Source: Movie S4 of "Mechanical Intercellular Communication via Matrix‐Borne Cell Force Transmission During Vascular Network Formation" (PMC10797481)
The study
The authors place human umbilical vein endothelial cells on synthetic electrospun dextran methacrylate fibres, coated with the adhesive peptide RGD and suspended over small microfabricated wells. They vary fibre stiffness and alignment and film how the cells behave.

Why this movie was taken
Two cells are patterned 200 µm apart on one suspended matrix, with each cell about the same distance from the well edge as from the other cell. Fibres here are non-aligned, of low (0.724 kPa) or high (19.7 kPa) stiffness. Cyan is LifeAct-GFP (F-actin, shows the cell bodies); magenta is rhodamine-labelled fibres. Frames are confocal projections over about 12 h; the methods give 10 min intervals, though the printed clock (apparently h:min) ends at 11:48. A title card reads 'Low Stiffness Non-Aligned'; the high-stiffness clip probably follows, but its position is not confirmed from the frames seen. Scale bar 200 µm.

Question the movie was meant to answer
How do the two cells and the fibres around them behave over time, and does this differ with matrix stiffness?

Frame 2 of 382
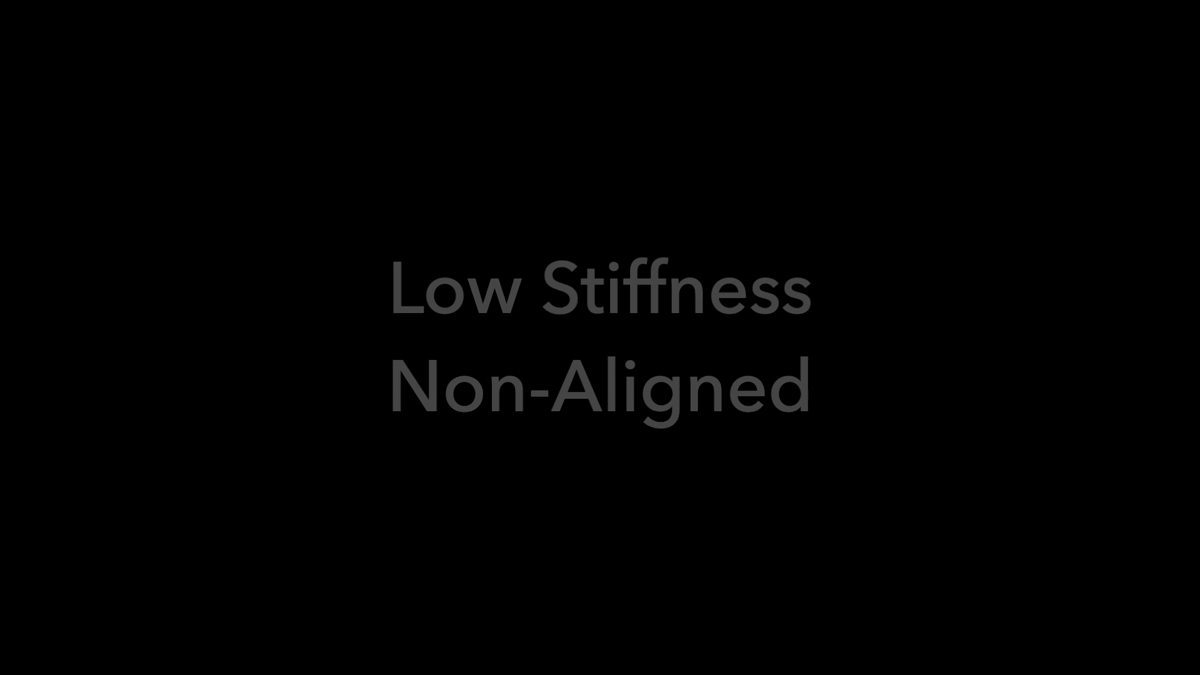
Two human umbilical vein endothelial cells are about to be followed as they pull on a suspended mesh of dextran methacrylate fibres. The cells grip the fibres through integrins that bind the RGD coating. In endothelial cells generally, actin polymerisation pushes protrusions out along fibres while myosin II contracts the actin network behind them, so force passes through the adhesions into the matrix. Soft fibres should bend, slide and gather under that load, whereas stiff ones should resist it. LifeAct-GFP will report F-actin and cell shape, and the rhodamine label will show how far the fibres are displaced.

The layout asks whether one cell can sense another mechanically. Each cell sits 200 µm from its partner and about as far from the rigid well edge, so it could extend toward either. If pulled fibres carry a directional cue, the cells might reach toward each other; random wandering or soluble signals could also bring them together, and the stiffness comparison helps separate these, though not completely.

No cell or fibre is visible yet: this frame is only the title card, announcing the low-stiffness, non-aligned condition (0.724 kPa). The cells' starting spread and any existing fibre recruitment therefore remain unknown.

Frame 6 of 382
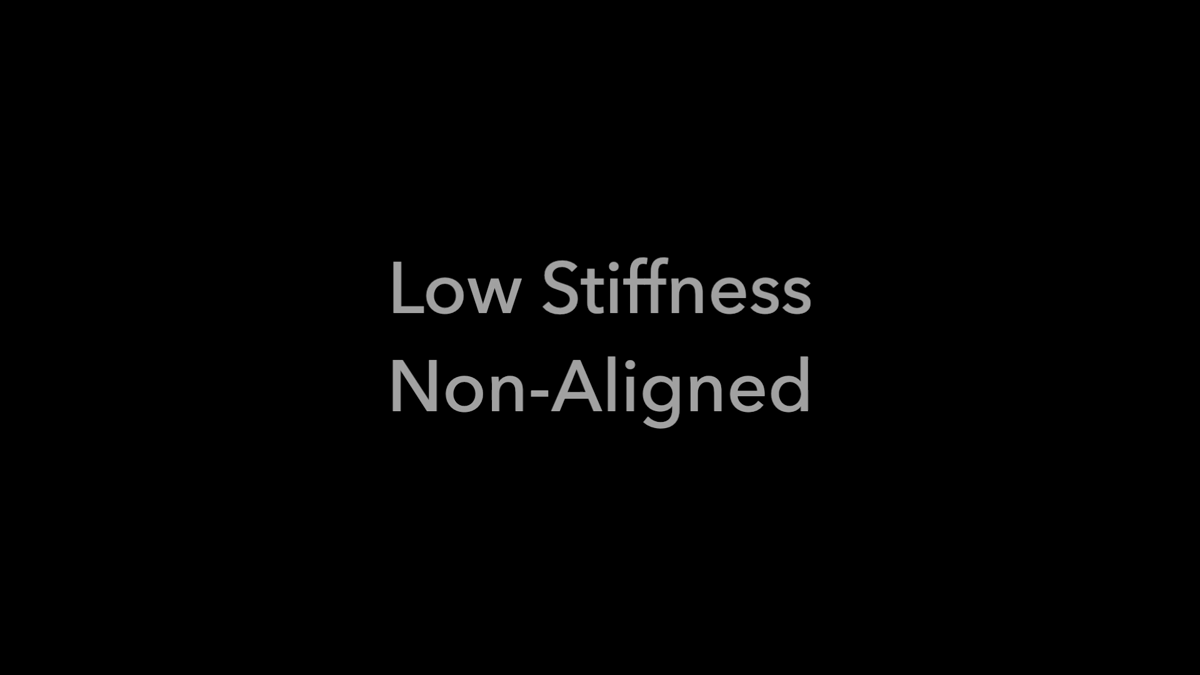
The endothelial cells and their fibres are still out of view, because the title card for the low-stiffness, non-aligned condition is only fading in, so no biological time has passed and nothing can yet be said about adhesion, contraction or fibre recruitment.

The first image of the cells will matter as a baseline. Cells that have already attached have probably begun loading the matrix before filming, so fibres gathered around a cell at the outset would reflect earlier pulling. Because this mesh starts without a preferred direction, any later alignment of fibres between the two cells would most simply be explained by their traction, although a chance bundle already present there could look similar unless it is seen to form.

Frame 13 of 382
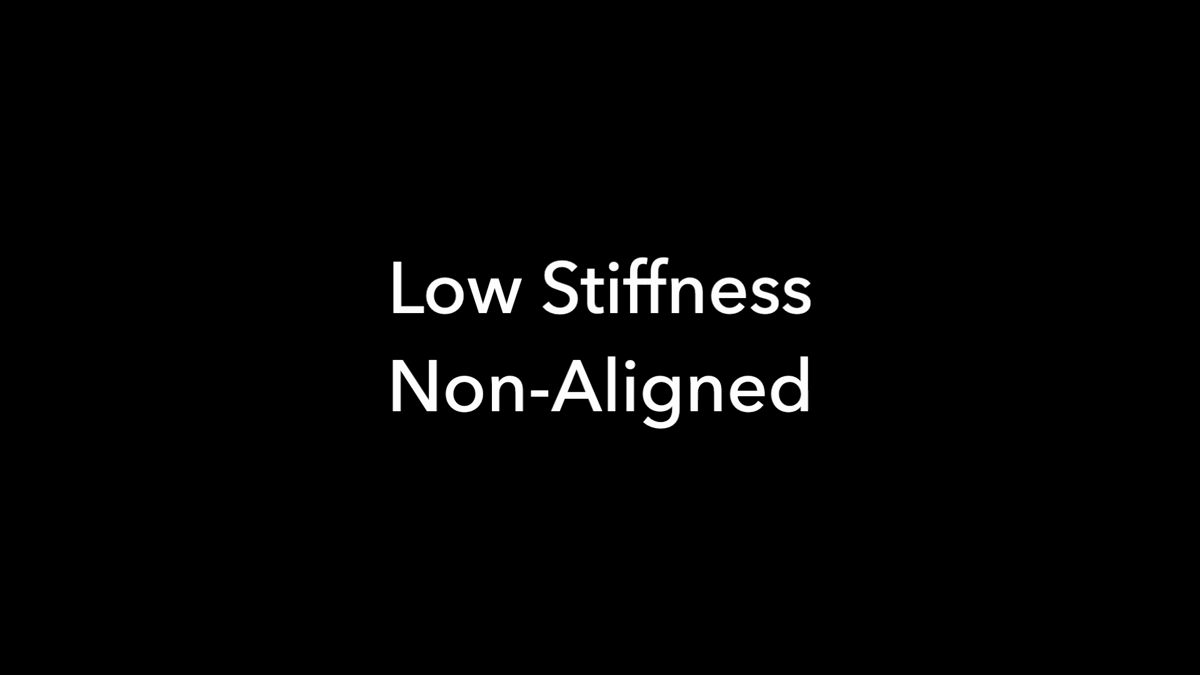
The endothelial cells and the soft fibres have still not been shown: the title card has only reached full brightness, so this interval contains no biological time and leaves every earlier expectation untested.

One point is worth settling before the cells appear. At 0.724 kPa the fibres should be compliant enough for a single cell's myosin-driven pull to bend and gather them, and in a suspended network such displacement can travel several cell lengths, because fibres under tension straighten and carry load while those under compression buckle. Whether the pull of either cell reaches across the 200 µm gap to its partner is therefore a fair question for this clip. The useful evidence would be rhodamine-labelled fibres moving midway between the cells before any F-actin-rich protrusion arrives there; fibre movement that starts only after protrusions arrive would point to local pulling instead.

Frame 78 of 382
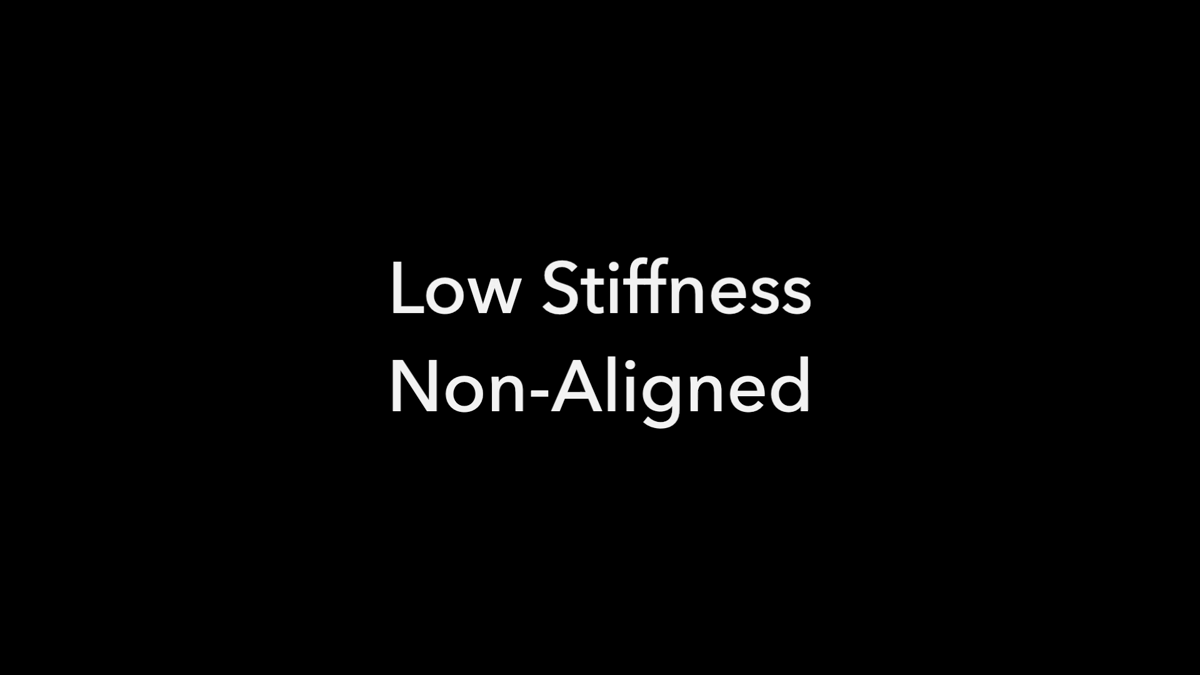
The two endothelial cells and their soft fibres remain unseen: the low-stiffness title card has only started to dim, so no biological time has passed and the predictions about traction and fibre recruitment are neither supported nor weakened.

When the cells appear, the direction of their first lasting protrusions will be informative. The well edge anchors the fibres rigidly, so a cell pulling toward it should meet more resistance than one pulling on free mesh, and in other systems cells often strengthen adhesions where the matrix resists. A partner cell that pulls back could probably create similar resistance across the gap. Extension toward the partner rather than the equally distant edge would therefore fit a cue from the other cell, though one pair could also do this by chance.

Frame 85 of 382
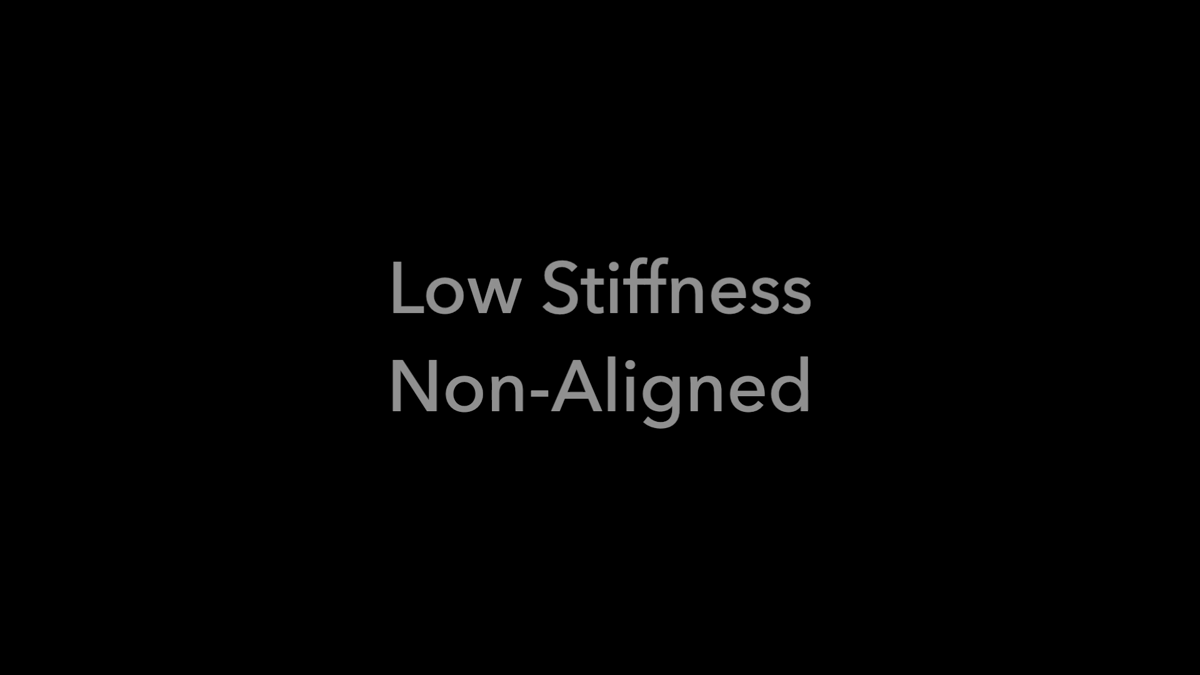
The two endothelial cells and the soft matrix are still not in view: the low-stiffness title card is continuing to fade, so no biological time has passed and nothing about adhesion, traction or cell-to-cell sensing has been tested.

Once filming begins, the 10 min sampling will set what can be read. In cells generally, actin-driven protrusions can extend and retract within minutes, so some will come and go between frames, whereas fibre recruitment builds up over many pulls and should be easier to follow. Fibres that spring back when a protrusion retracts would point to elastic loading that needs sustained myosin pull; fibres that stay gathered would suggest lasting rearrangement, probably through fibres sticking or tangling together, although continued pulling by the cell could look the same.

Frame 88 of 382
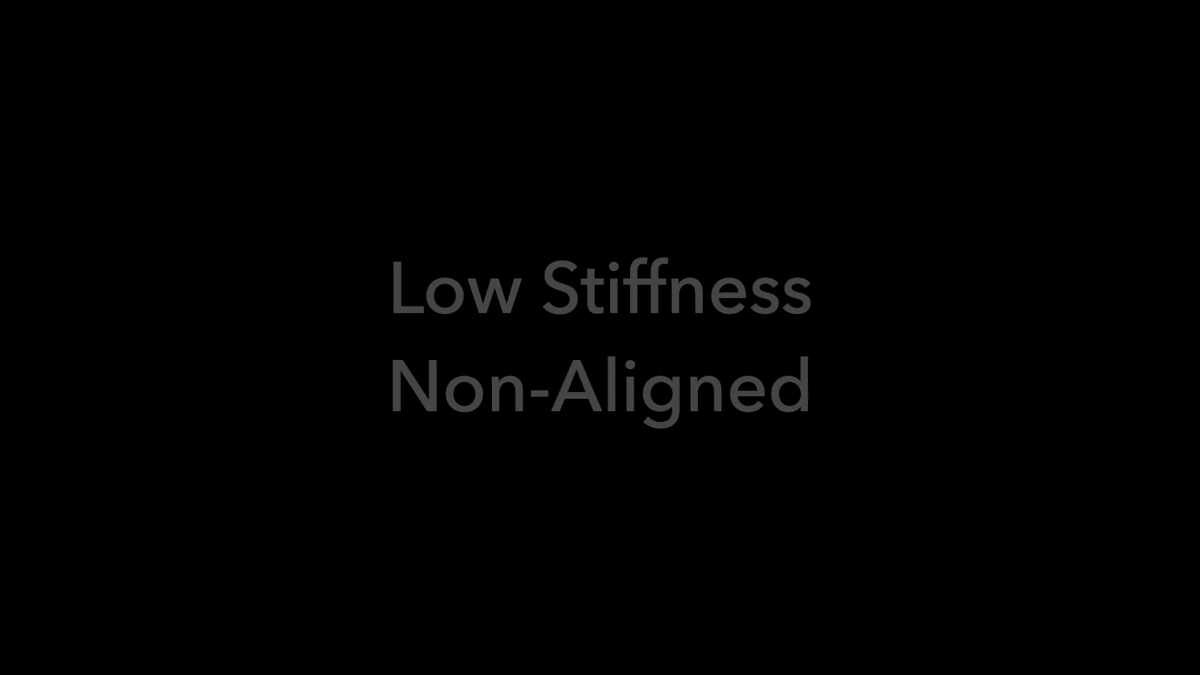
The two endothelial cells and their soft fibres are still hidden: the low-stiffness title card is nearly gone, so no biological time has passed and every earlier expectation about traction, fibre recruitment and sensing between the cells stays untested.

One caution for reading the first cell images is that LifeAct-GFP binds F-actin but does not report myosin activity or force. A brighter cell could hold more F-actin, express more reporter, or simply have rounded up so that more actin is stacked in the projection. Traction is therefore better judged from movement of the rhodamine-labelled fibres toward a cell. Even that is only a measure of displacement: the same pull would move soft fibres further than stiff ones, so greater fibre movement here than in a high-stiffness clip would not by itself show that these cells contract harder.

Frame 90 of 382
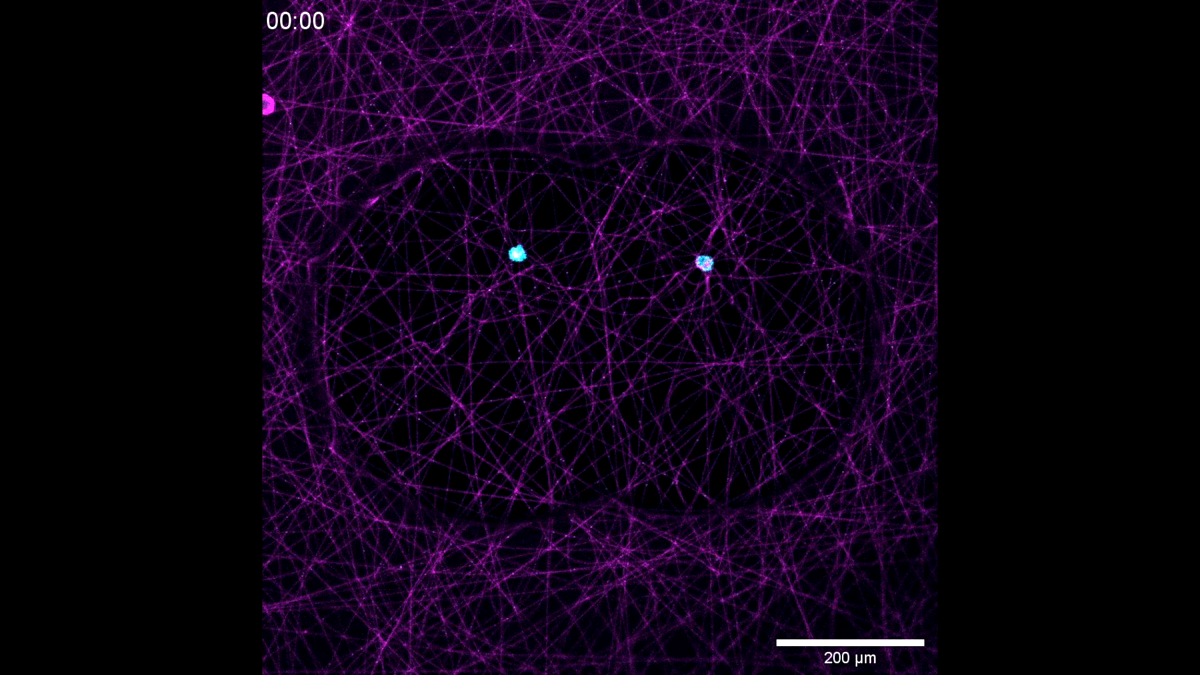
The two endothelial cells are compact and rounded at 00:00, about 25 µm across, with no visible F-actin protrusion along a fibre. They were probably deposited recently and have yet to spread. Roundness need not mean weak attachment, however: in this study's other soft-fibre movies, cells that carried spikes when filming began rounded up over the next two to three hours, so a compact cell can already hold its fibres. Their partner is roughly 250 µm away centre to centre, and the well edge along the same axis is similarly distant, but the upper edge is nearer, at about 150 µm, so the earlier assumption that both targets are equally far does not hold in every direction.

The mesh between them is sparse, with no continuous bundle joining the cells, which is a useful baseline. Several fibres already converge on the right-hand cell, and rhodamine signal overlaps its body, whereas the left-hand cell shows little of this. Early pulling could explain it, but so could a chance fibre junction, disturbance during patterning, or fibres lying above or below the cell in the projection. Curved, slack fibres elsewhere show that waviness alone is not evidence of traction.

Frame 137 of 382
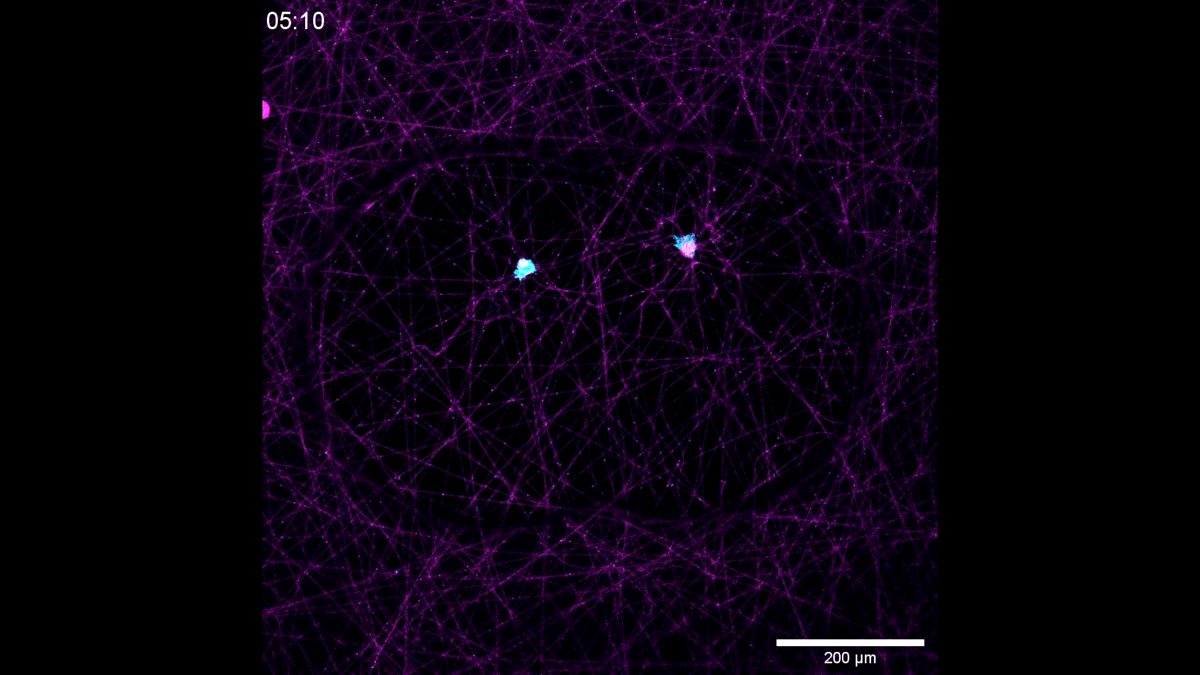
Both endothelial cells grip and pull the soft fibres, and the stronger pull passes from the left-hand cell to the right-hand one. For about three hours they stay nearly round, yet by 03:20 fibres within about 100 µm of the left-hand cell have already shifted some 4-6 µm toward it, against 1-2 µm around its partner, so a round cell can bear load. By 04:40 the left-hand cell puts a lobe out toward its partner and has advanced about 20 µm, and fibres midway across the gap have moved about 7 µm its way.

An F-actin-rich cap crowns the right-hand cell by 04:20, and by 05:10 it bears short spikes toward the upper edge and its partner's side, with rhodamine signal concentrated at the opposite pole, probably fibre gathered by rearward actin flow and myosin II contraction. Fibres up to about 130 µm away have now moved roughly 10 µm toward it, some curling, probably buckled. Meanwhile the left-hand cell withdraws its lobe and slips back several micrometres, fibres around it relax, and the mid-gap fibres reverse toward the right-hand cell while F-actin of both cells is still 85-95 µm away. The soft mesh therefore carries pull to the middle of the gap before any protrusion arrives, and the left-hand cell has probably lost some of its grip or been out-pulled.

The cells are about 30 µm closer. Mutual sensing is not established: the right-hand cell also moved toward the nearer upper edge, the left-hand cell's lobe lasted less than an hour, and no bundle joins them.

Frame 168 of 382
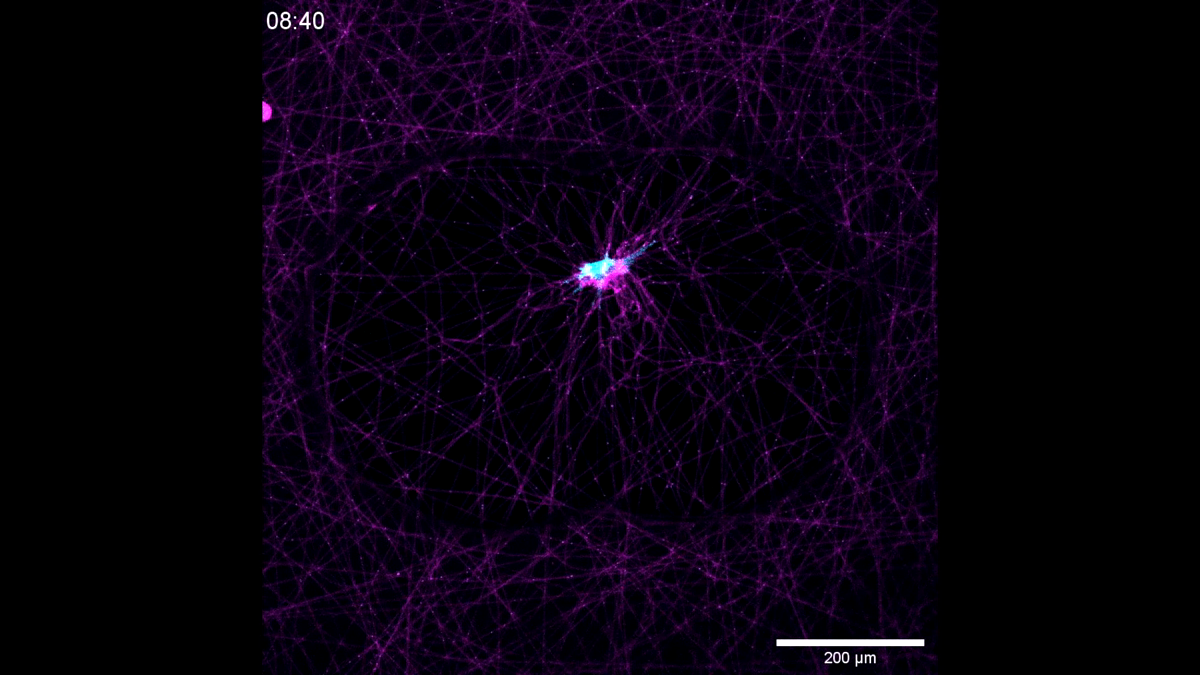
The right-hand endothelial cell reels in the soft mesh, its partner rides along with it, and the two then reach out and meet. Between 05:10 and 05:40 fibres midway across the gap move about 15 µm toward the right-hand cell, while its nearest F-actin is still some 55 µm from them. A protrusion toward the partner appears by 05:50, and mid-gap fibres then bend sharply beside it. From 05:30 to 06:20 the left-hand cell shifts about 23 µm toward its partner with no lasting protrusion that way, and fibres to its left, above and below shift 20-32 µm in the same direction. A crawling cell would pass its fibres, so much of this early advance is probably towing.

Active reaching follows. The left-hand cell sends a long F-actin process into the gap by 06:50, the right-hand cell's tip comes within a few micrometres of it, and a continuous thin process joins them at 07:00. Body separation falls from about 215 µm at 05:40 to 165 µm at 06:20 and 75 µm at 07:00, fastest at about 4 µm/min between 06:40 and 06:50; the bodies are barely separable by 08:40. In collagen, macrophages migrate toward a moving force source through such deformation fields (PMC6478854), so these cells may also sense the pull, but a soluble cue or chance is not excluded.

Fibres now radiate from the pair toward the well edges, with curled, probably buckled segments below. A new protrusion follows the bundle toward the upper right. Touching membranes are likelier than fusion, and LifeAct cannot show whether junctions formed.

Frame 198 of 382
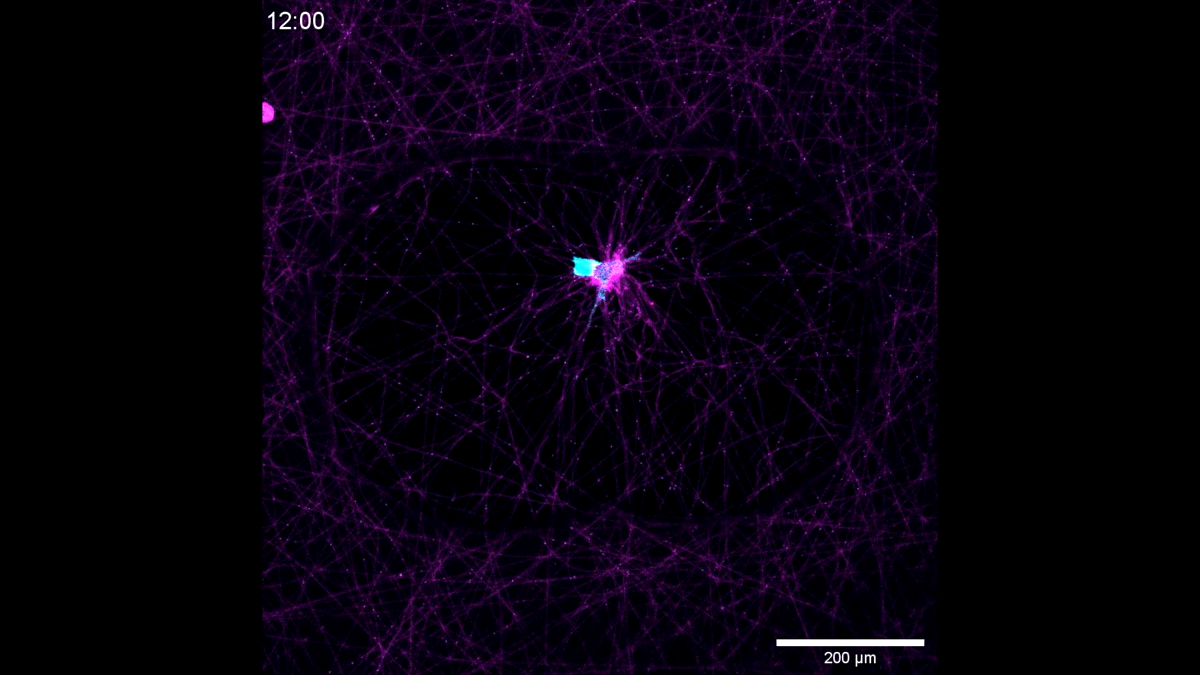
The two endothelial cells stay together but divide into unequal roles: one holds most of the gathered fibres while the other shifts against it. From about 09:20 the F-actin-brighter cell, probably the original left-hand one, shifts outward and lengthens, and by 10:20 the bodies lie about 50 µm apart, joined by a narrow F-actin neck. By 10:40 its outer end has drawn in by roughly 20 µm and it has rounded against its partner, where it remains with the bodies about 40 µm apart. Two resolvable bodies argue against fusion. The neck suggests an adhesive link, perhaps under tension, but a shared fibre could also tether them, and the shortening could be ordinary retraction of the outer end.

The dimmer, presumably right-hand cell sits within the dense rhodamine signal and keeps the fibres converging on it. Its upper-right protrusion persists to 10:00, is gone by 10:10 and regrows by 10:50 in nearly the same direction. Downward processes appear from 11:00, the longest about 50 µm at 12:00 along radiating fibres. It therefore seems to probe tracks its own pulling has made. Rhodamine signal close to the pair rises only slightly, so recruitment has largely levelled off. The gathered fibres persist as protrusions change, but continuing myosin pull and lasting entanglement remain indistinguishable; on similar dextran methacrylate fibres, little shape was recovered after endothelial cells were lysed (PMC6327038).

